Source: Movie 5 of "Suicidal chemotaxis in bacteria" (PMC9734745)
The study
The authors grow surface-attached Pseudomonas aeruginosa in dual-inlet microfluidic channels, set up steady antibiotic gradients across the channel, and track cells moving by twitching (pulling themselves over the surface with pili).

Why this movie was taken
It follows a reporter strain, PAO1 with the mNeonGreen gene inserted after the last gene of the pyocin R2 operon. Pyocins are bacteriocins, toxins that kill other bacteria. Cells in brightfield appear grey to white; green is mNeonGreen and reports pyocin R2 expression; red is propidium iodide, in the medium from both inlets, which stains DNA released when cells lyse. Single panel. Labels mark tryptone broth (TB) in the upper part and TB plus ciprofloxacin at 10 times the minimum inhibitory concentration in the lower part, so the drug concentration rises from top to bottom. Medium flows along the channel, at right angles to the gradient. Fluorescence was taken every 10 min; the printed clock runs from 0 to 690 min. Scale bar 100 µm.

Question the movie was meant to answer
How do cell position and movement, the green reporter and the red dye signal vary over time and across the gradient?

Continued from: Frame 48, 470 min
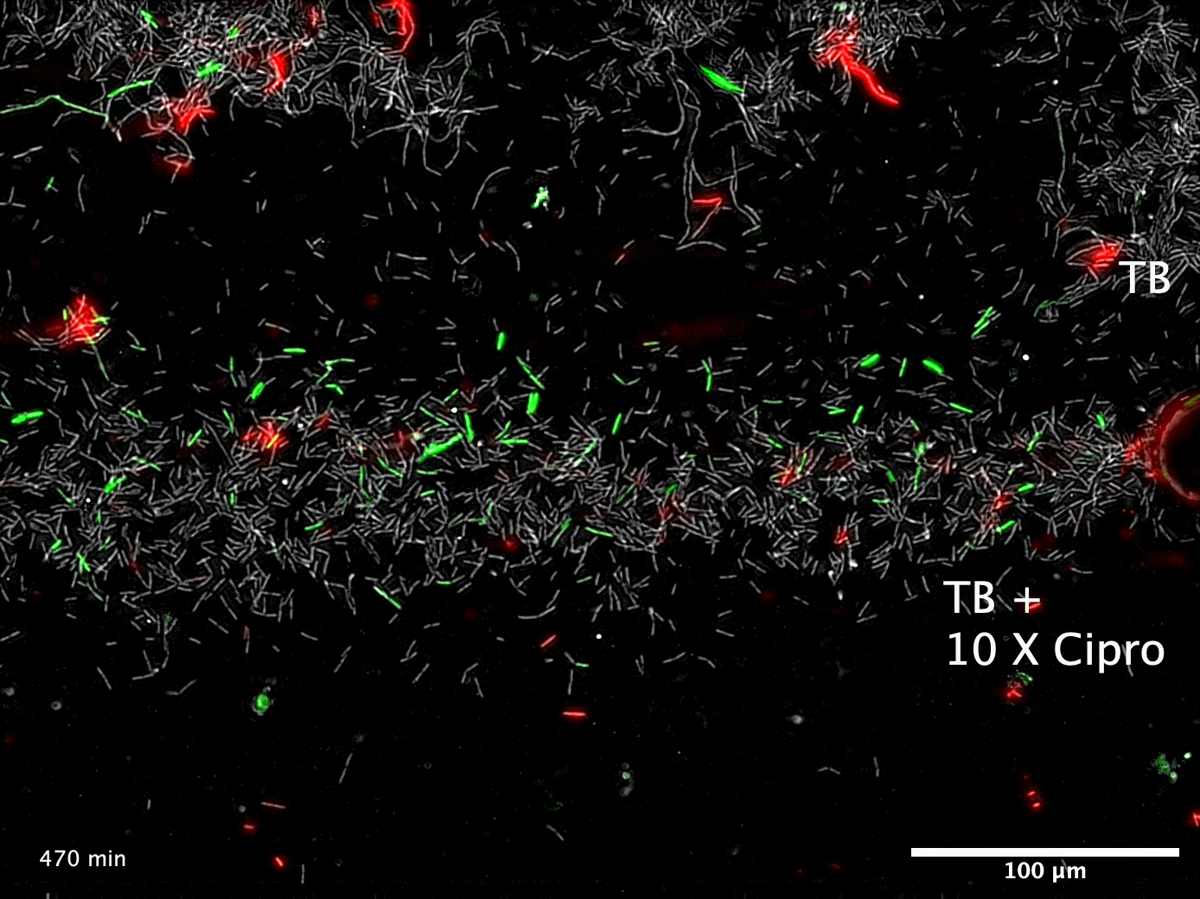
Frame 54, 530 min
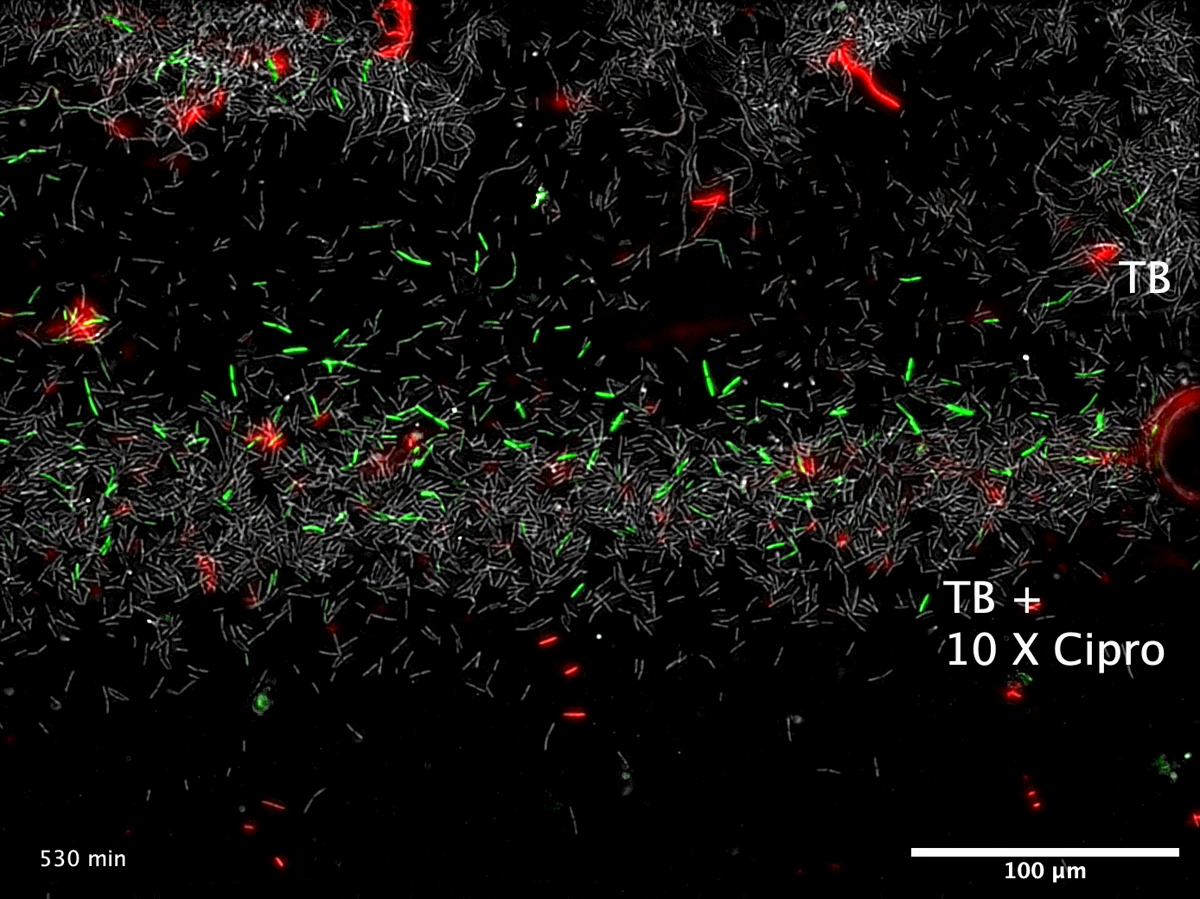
Pyocin induction is reaching lower drug concentrations, as a new cohort switches on while older producers lyse. In the once-sparse zone between microcolonies and belt, which short rods are now filling, several thin, mostly dark or dim cells become bright from about 490 min, including one curved filament. A ring of expressing cells also appears within a low-drug microcolony. Accumulating damage probably explains this, although arrival and released toxins or DNA could contribute.

A very bright pair at a microcolony margin is lost over 20 min, with propidium iodide-stained DNA appearing as each part vanishes. Above the belt, a bright producer lasts through 500 min and is gone by 510 min; a faint cloud appears about 12 µm downstream at the same level, so its DNA probably washed away rather than never being released. Nearby rods brighten in turn.

The belt grows denser, and its drug-side edge advances about 10–15 µm, although the farthest cells hardly move outward. Just beyond it, a rod with weak mNeonGreen brightens until 490 min. By 500 min the reporter is gone and propidium iodide enters at one pole, and by 510 min the whole rod is stained and keeps its shape. So a producer can fail without exploding: its protein leaks out or is lost while its DNA stays inside. In other work, producers lacking the pyocin holin and lysin also die by losing their fluorescent protein instead of bursting [PMC8609362].

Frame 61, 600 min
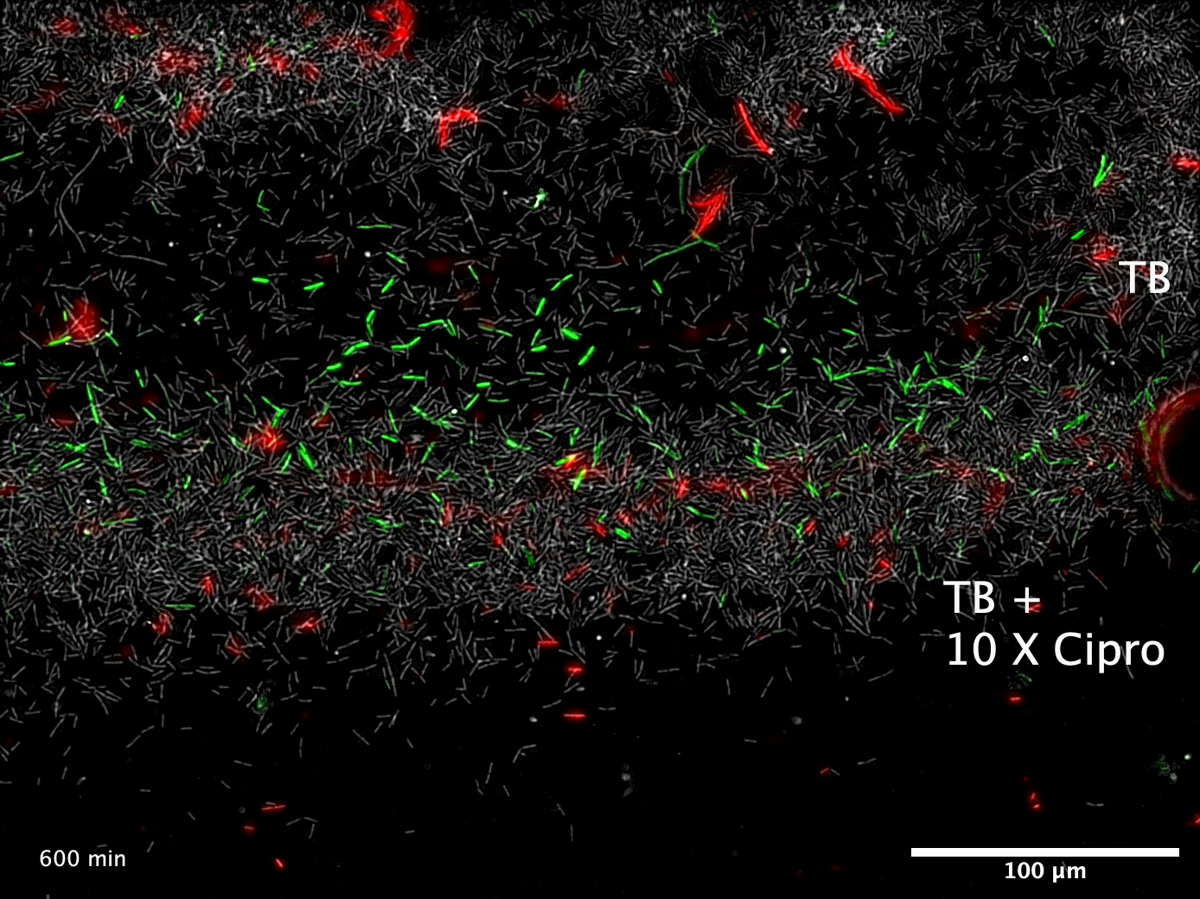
Pyocin induction and lysis are now sweeping through the cohort I saw switch on at lower drug. Three neighbouring producers above the belt burst one after another: a bent filament gives way to a propidium iodide cloud by 570 min, the curved filament beside it stays bright at 570 min and is a cloud by 580 min, and a bright pair between them follows by 590 min. Each loss fits within 10 min and the clouds fade quickly. The succession may reflect similar damage histories; whether one lysis promotes the next cannot be told here. Many nearby short rods brighten in their place, and others induce along the belt's low-drug flank. The ring of producers inside the low-drug microcolony largely disappears as several DNA patches appear among the cells, consistent with clustered pyocin release.

At the microcolony margins, two long filaments with no evident reporter signal take up propidium iodide by 580 min and keep their shape, so membrane failure here need not follow visible induction. Beside an older DNA patch, other filaments gradually gain mNeonGreen.

Short rods keep filling the gap between microcolonies and belt. On the drug side, the sparse fringe reaches about 14 µm farther up-gradient and new propidium iodide foci appear within it, so cells there are dying even as the front advances, probably through continued twitching or attachment.

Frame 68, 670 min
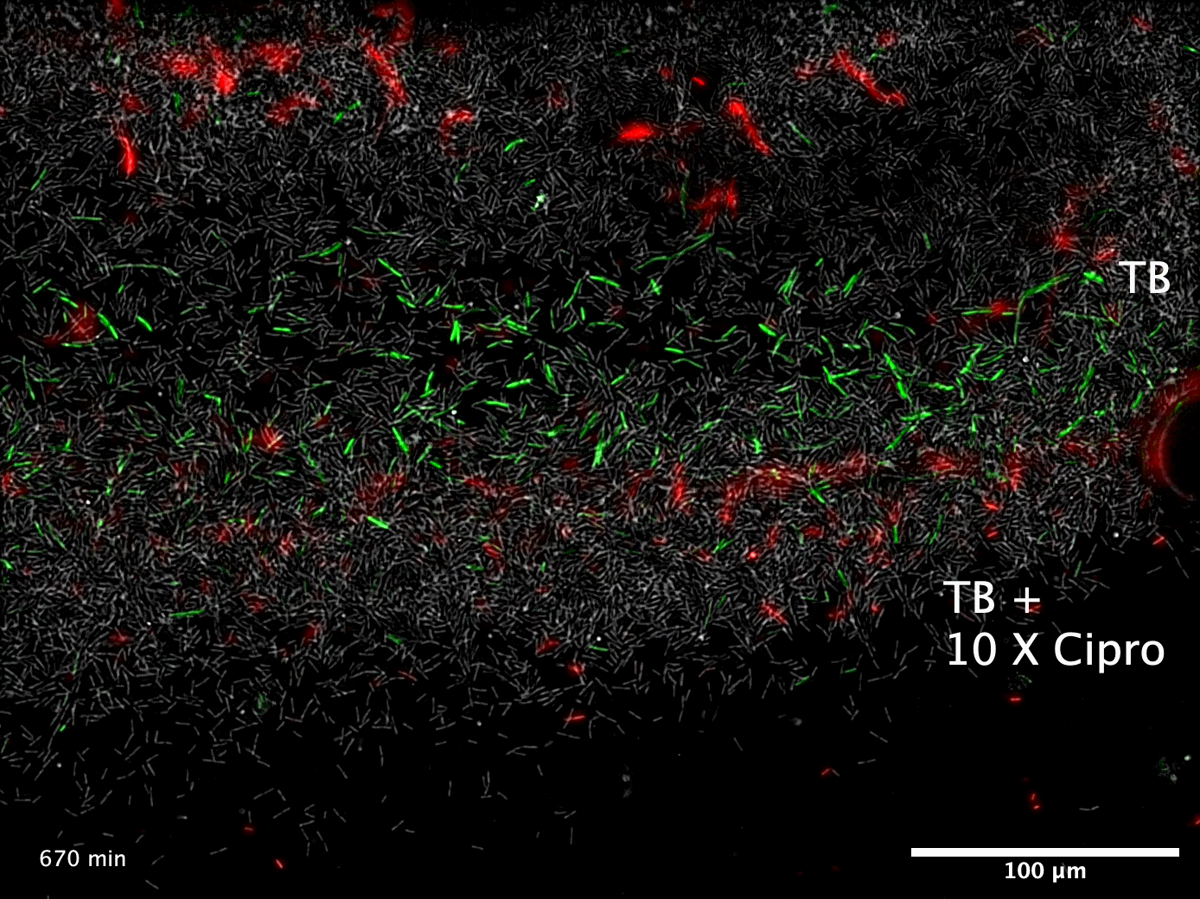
Pyocin induction and lysis now run as a standing turnover zone between the microcolonies and the belt. Very bright rods keep vanishing, often beside faint clouds that soon fade, yet new mNeonGreen-positive rods replace them, so the producer band persists as short rods fill the gap around it. Propidium iodide-stained DNA builds up as a patchy stripe along this band's drug side, probably because densely packed cells hold it against flow.

The curved filament beside the microcolony DNA patch brightens until 640 min, then largely disappears by 650 min as diffuse DNA spreads there. Its dimmer neighbour survives, as expected if lysis comes only after strong expression. Two more large DNA patches appear at low drug by 670 min, so death continues there too.

The belt's drug-side edge advances roughly 10–20 µm along the stretch downstream of the pillar, and the fringe ahead becomes more populated. These cells are mostly short and reporter-dark, so continued arrival by twitching or attachment is likely, but division could contribute.

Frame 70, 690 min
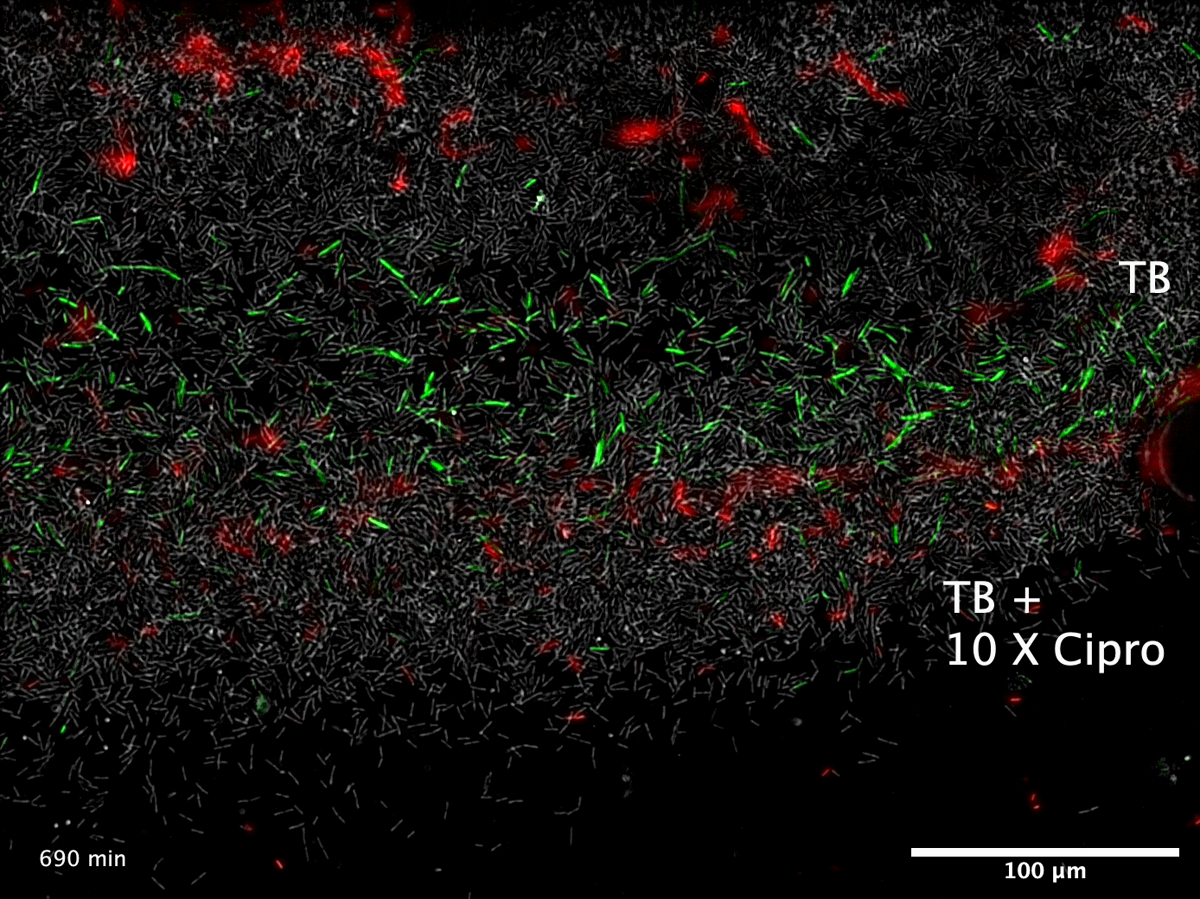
Pyocin induction and lysis continue as a turnover zone to the last frame. In the producer band, a long mNeonGreen-positive pair loses one part between 680 and 690 min, and a small propidium iodide cloud takes its place while the other part stays bright. Nearby, a long curved filament brightens steadily, probably a cell accumulating pyocin.

On the low-drug side, expressing filaments at a microcolony margin are mostly lost by 690 min as propidium iodide-stained DNA builds up beside them. Another filament, already stained, holds its shape through 680 min, then gives way to a compact cloud. Stained cells that keep their shape, which I read as failing without explosive lysis, may therefore sometimes burst later.

The drug-side fringe barely changes in these 20 min. Over the whole movie, the population spreads toward the drug, and some expressing cells move that way before lysis. Division and attachment still cannot be excluded as contributors to the advance.

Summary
Ciprofloxacin breaks DNA. From other work, RecA-linked damage signalling then switches on the pyocin genes, and producers must lyse to release R2 particles. At 0 min the cells were sparse, with reporter expression and propidium iodide unrelated to the gradient. By 90 min cells near low drug were dividing, mid-channel cells were lengthening and inducing, and those near the source barely grew. Producers brightened over about 40 min to three hours, then vanished within one 10-min interval, most beside or just upstream of a cloud of stained DNA. From 90 min, cells near mid-channel stepped toward the drug about twice as often as away. From 270 min short, mostly reporter-dark rods gathered in a mid-channel belt. It was dense by 420 min and spread toward the drug until the end, through biased twitching plus some mix of division and attachment from flow. From about 490 min induction appeared between the belt and the low-drug microcolonies. By 670–690 min this was a turnover zone where new producers replaced lysed ones, while DNA persisted as a patchy stripe on its drug side.

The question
Largely answered. Scattered cells (0 min) formed a mid-channel belt (270, 420 min), whose edge then advanced toward the drug (600, 690 min). Movement was biased up-gradient: near the midline on its low-drug side, 81 steps toward against 39 away from 90 to 180 min, and 90 against 32 from 180 to 270 min. Expressing cells shared the bias (24 against 8 from 270 to 360 min, 29 against 9 to 420 min), and one travelled about 34 µm in 30 min as it induced. The reporter rose most strongly at intermediate doses, later concentrating on the belt's low-drug flank, while the leading cells stayed mostly dark. Propidium iodide usually followed reporter loss, supporting induction before lysis. The 10-min frames allow only short links between positions, so the size of the bias is approximate, and this movie alone does not show which sensory system causes it.

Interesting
Producers load slowly and burst abruptly, as in the rod above the belt at 420 min, which brightened for nearly three hours. They look thicker before they vanish, but their brightfield outline hardly changes, so this is mostly glow, not swelling. Known explosive lysis takes seconds to a minute [PMC4834629]. Imaging every few seconds would show whether these cells round up first.

Some cells take up propidium iodide while keeping their shape. Most showed no reporter (420, 470, 600 min), but one beyond the belt had expressed it until 490 min, then lost it as the dye entered. Reporter-dark staining may therefore mean death from the drug itself or expression too weak to see. Being hit by released R2 is less likely, since producers are thought to avoid their own particles through their lipopolysaccharide [PMC12694933]. A pyocin-deletion strain in the same gradient would separate these causes.

The belt forms beyond a sparse gap rather than spreading continuously from the microcolonies (270, 420 min). Biased twitching could feed it, but the companion wild-type movie in the same type of gradient shows no such belt by 474 min, so attachment of cells from the flow probably matters too; the cause is a guess. In the companion movie of a pilG mutant, which rarely reverses, the up-gradient bias was weaker than in its complemented control. Running that mutant with this reporter, with no cells in the inflow, would test how much of the belt needs directed twitching.

